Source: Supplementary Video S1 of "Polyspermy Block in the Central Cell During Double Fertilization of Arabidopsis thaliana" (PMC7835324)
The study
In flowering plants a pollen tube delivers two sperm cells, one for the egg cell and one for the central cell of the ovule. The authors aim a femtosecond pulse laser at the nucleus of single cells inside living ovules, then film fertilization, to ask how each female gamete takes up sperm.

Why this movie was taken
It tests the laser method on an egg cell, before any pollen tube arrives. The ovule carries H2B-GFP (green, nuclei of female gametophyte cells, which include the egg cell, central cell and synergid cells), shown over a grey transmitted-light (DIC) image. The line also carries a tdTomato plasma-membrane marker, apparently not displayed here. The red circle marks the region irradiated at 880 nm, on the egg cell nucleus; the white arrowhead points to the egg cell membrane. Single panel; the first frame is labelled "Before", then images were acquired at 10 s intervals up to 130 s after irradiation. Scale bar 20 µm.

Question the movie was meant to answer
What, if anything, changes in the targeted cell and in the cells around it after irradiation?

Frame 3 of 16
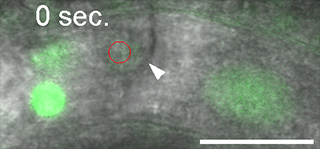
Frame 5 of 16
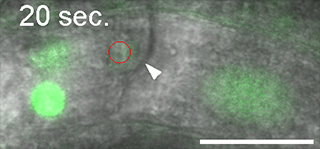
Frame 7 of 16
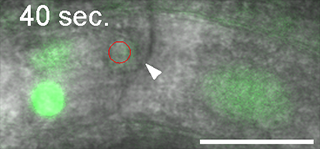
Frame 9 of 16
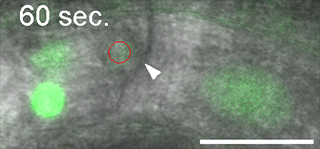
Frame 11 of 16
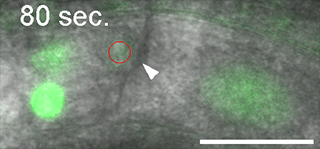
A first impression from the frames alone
The egg yields late and in phases after its nucleus is hit: small retreat, pause, fast retreat, near-plateau. Seen: most H2B-GFP is already gone at 0 s, but the egg front retreats about 0.3 µm by 20 s, hardly moves to 50 s, moves fastest from 50 to 80 s, and nearly stops after 100 s. Total retreat is about 1-1.8 µm, with at most about 0.3 µm shared by surrounding tissue. The faint remaining nuclear signal moves the same way. Inference: a single large rupture should give an immediate, decelerating collapse, so the later acceleration points to a threshold. Options include a leak that widens, an interface that yields once egg turgor falls below central cell pressure, or a delayed cellular response such as calcium-driven ion efflux or cytoskeletal loss. The near-plateau could mean pressure balance, resealing or death.

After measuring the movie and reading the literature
One laser-hit egg cell shrinks after a delay
After a laser hit its nucleus, one plant egg cell held its shape for almost a minute and then gave way within about 30 seconds, while the egg cell in the authors' only comparable film had mostly given way by 10 seconds.

The first reader said that the egg cell's front, facing the central cell, retreats in phases after its nucleus is irradiated. The main phase is real in this one egg cell. I tracked the DIC line only in rows the authors' hand-moved arrowhead never touches. The front is unchanged at 0 s, 0.2 µm back at 20 s, nearly still to 50 s, then retreats about 0.9 µm by 80 s and reaches about 1.3 µm. All six row blocks show the late jump, smooth curves fit worse, and the tracker recovered smooth, linear and pausing retreats injected into the real image. The faint nuclear GFP remnant, a separate channel, shifts in the same interval, and neighbouring nuclei do not jump.

Other parts are weaker. The first step is near drift. Two of six blocks creep during the pause, and the lowest block still retreats 0.74 µm after 80 s, so 'near-plateau' is only an average. A single plane cannot rule out some tilt.

The pause did not repeat: 0 of 1. In Video 2, where the plasma membrane is labelled, the thin egg membrane has made most of its move by the 10 s frame in three of three usable segments, although the dome over that egg keeps sinking to 130 s. In Fig 1B at 0 s the membrane seems close to its old place. The paper itself reports 28 of 40 irradiated egg cells without obvious deformation within 130 s, and says GFP loss was not always linked to disruption.

My inference is that loss of the nuclear signal and mechanical failure are separate events whose delay differed between these two ovules. Pulse dose varied from 1 to 17 exposures and may be the reason. Late rupture, a widening leak, a pressure threshold or delayed ion efflux would look alike at 10 s sampling, so the reader's threshold is possible but untested. No sham, leak dye, pressure or 3D data exist to decide, and the average plateau does not distinguish pressure balance from resealing or death.

The source paper reports rapid shrinking within 130 s but no time course in what I read and saw; Fig S1 could not be displayed, and its legend lists only three time points. Passive shrinkage after membrane failure is known in plant cells, and channel-driven shrinkage is reviewed. Ten searches found no egg cell collapse latency, but the older ablation papers were not opened. What remains is a small, sound measurement from one ovule: loss of nuclear GFP does not tell when the cell gives way.

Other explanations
(1) Pressure-threshold buckling after a slow leak: fits the late acceleration and flattening; not separable from a rupture that simply happens late, at 10 s sampling; about 20%. (2) Active delayed response (ion efflux, calcium, cytoskeleton): ion-channel shrinkage in dying plant cells is reviewed, nothing here measures it; about 10%. (3) Focus or tilt of the DIC line: the lower arm of the line sharpens and the lower integument decorrelates to 0.63, but the upper integument keeps 0.92 and the GFP remnant shifts in the same interval; a single plane cannot exclude a part; about 8% as the whole cause. (4) Drift or arrowhead steering: excluded for the fast phase (drift at most 0.3 px, arrow-free rows), possible for part of the first 0.2 µm. The reader's inference 'acceleration, hence threshold' is allowed but not required.

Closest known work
Nearest: PMC7835324 (opened, the source): same event and method, reports shrinkage within 130 s and its dissociation from GFP loss; what is left as new is only the within-movie time course and the difference in delay between its two films. PMC8117276 (opened by keyword): heat-shocked tobacco BY-2 cells; passive protoplast shrinkage after membrane and vacuole rupture; different cell, trigger and time scale. PMC7604285 (opened): review of anion and delayed potassium efflux in plant cell shrinkage; no laser or egg cell. PMC12187931 (opened by keyword): single-cell laser ablation in Arabidopsis roots with calcium waves; no collapse kinetics in the passages read. PMC6900583 (opened by keyword): review of targeted ablation; none found. PMC7284614 (abstract only): femtosecond cutting of Hechtian strands, no visible change in morphology. Hamamura 2014, Gooh 2015 and Higashiyama 2001, cited by the source, were not opened.

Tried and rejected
Phase correlation of the front strip: locked onto the moving arrowhead. Row minima in the lower arm and rows 58-64: too noisy. Outer-contour radii in Video 2 at -25 to -5 degrees: suspect, near the arrowhead; the upper dome over that egg (-75 to -55 degrees) first lies 1.4 px outward at 10 s, then sinks by up to 3.8 px by 130 s, so part of that egg retreats gradually after the early jump. First thin-line pass in Video 2 gave a wrong value at 110 s; repeated with the arrowhead masked. Central cell nucleus drift as proof of pressure release: rejected, it moves as much before irradiation. The early 0.2 µm step as an egg-specific phase and a firm plateau: not secure.

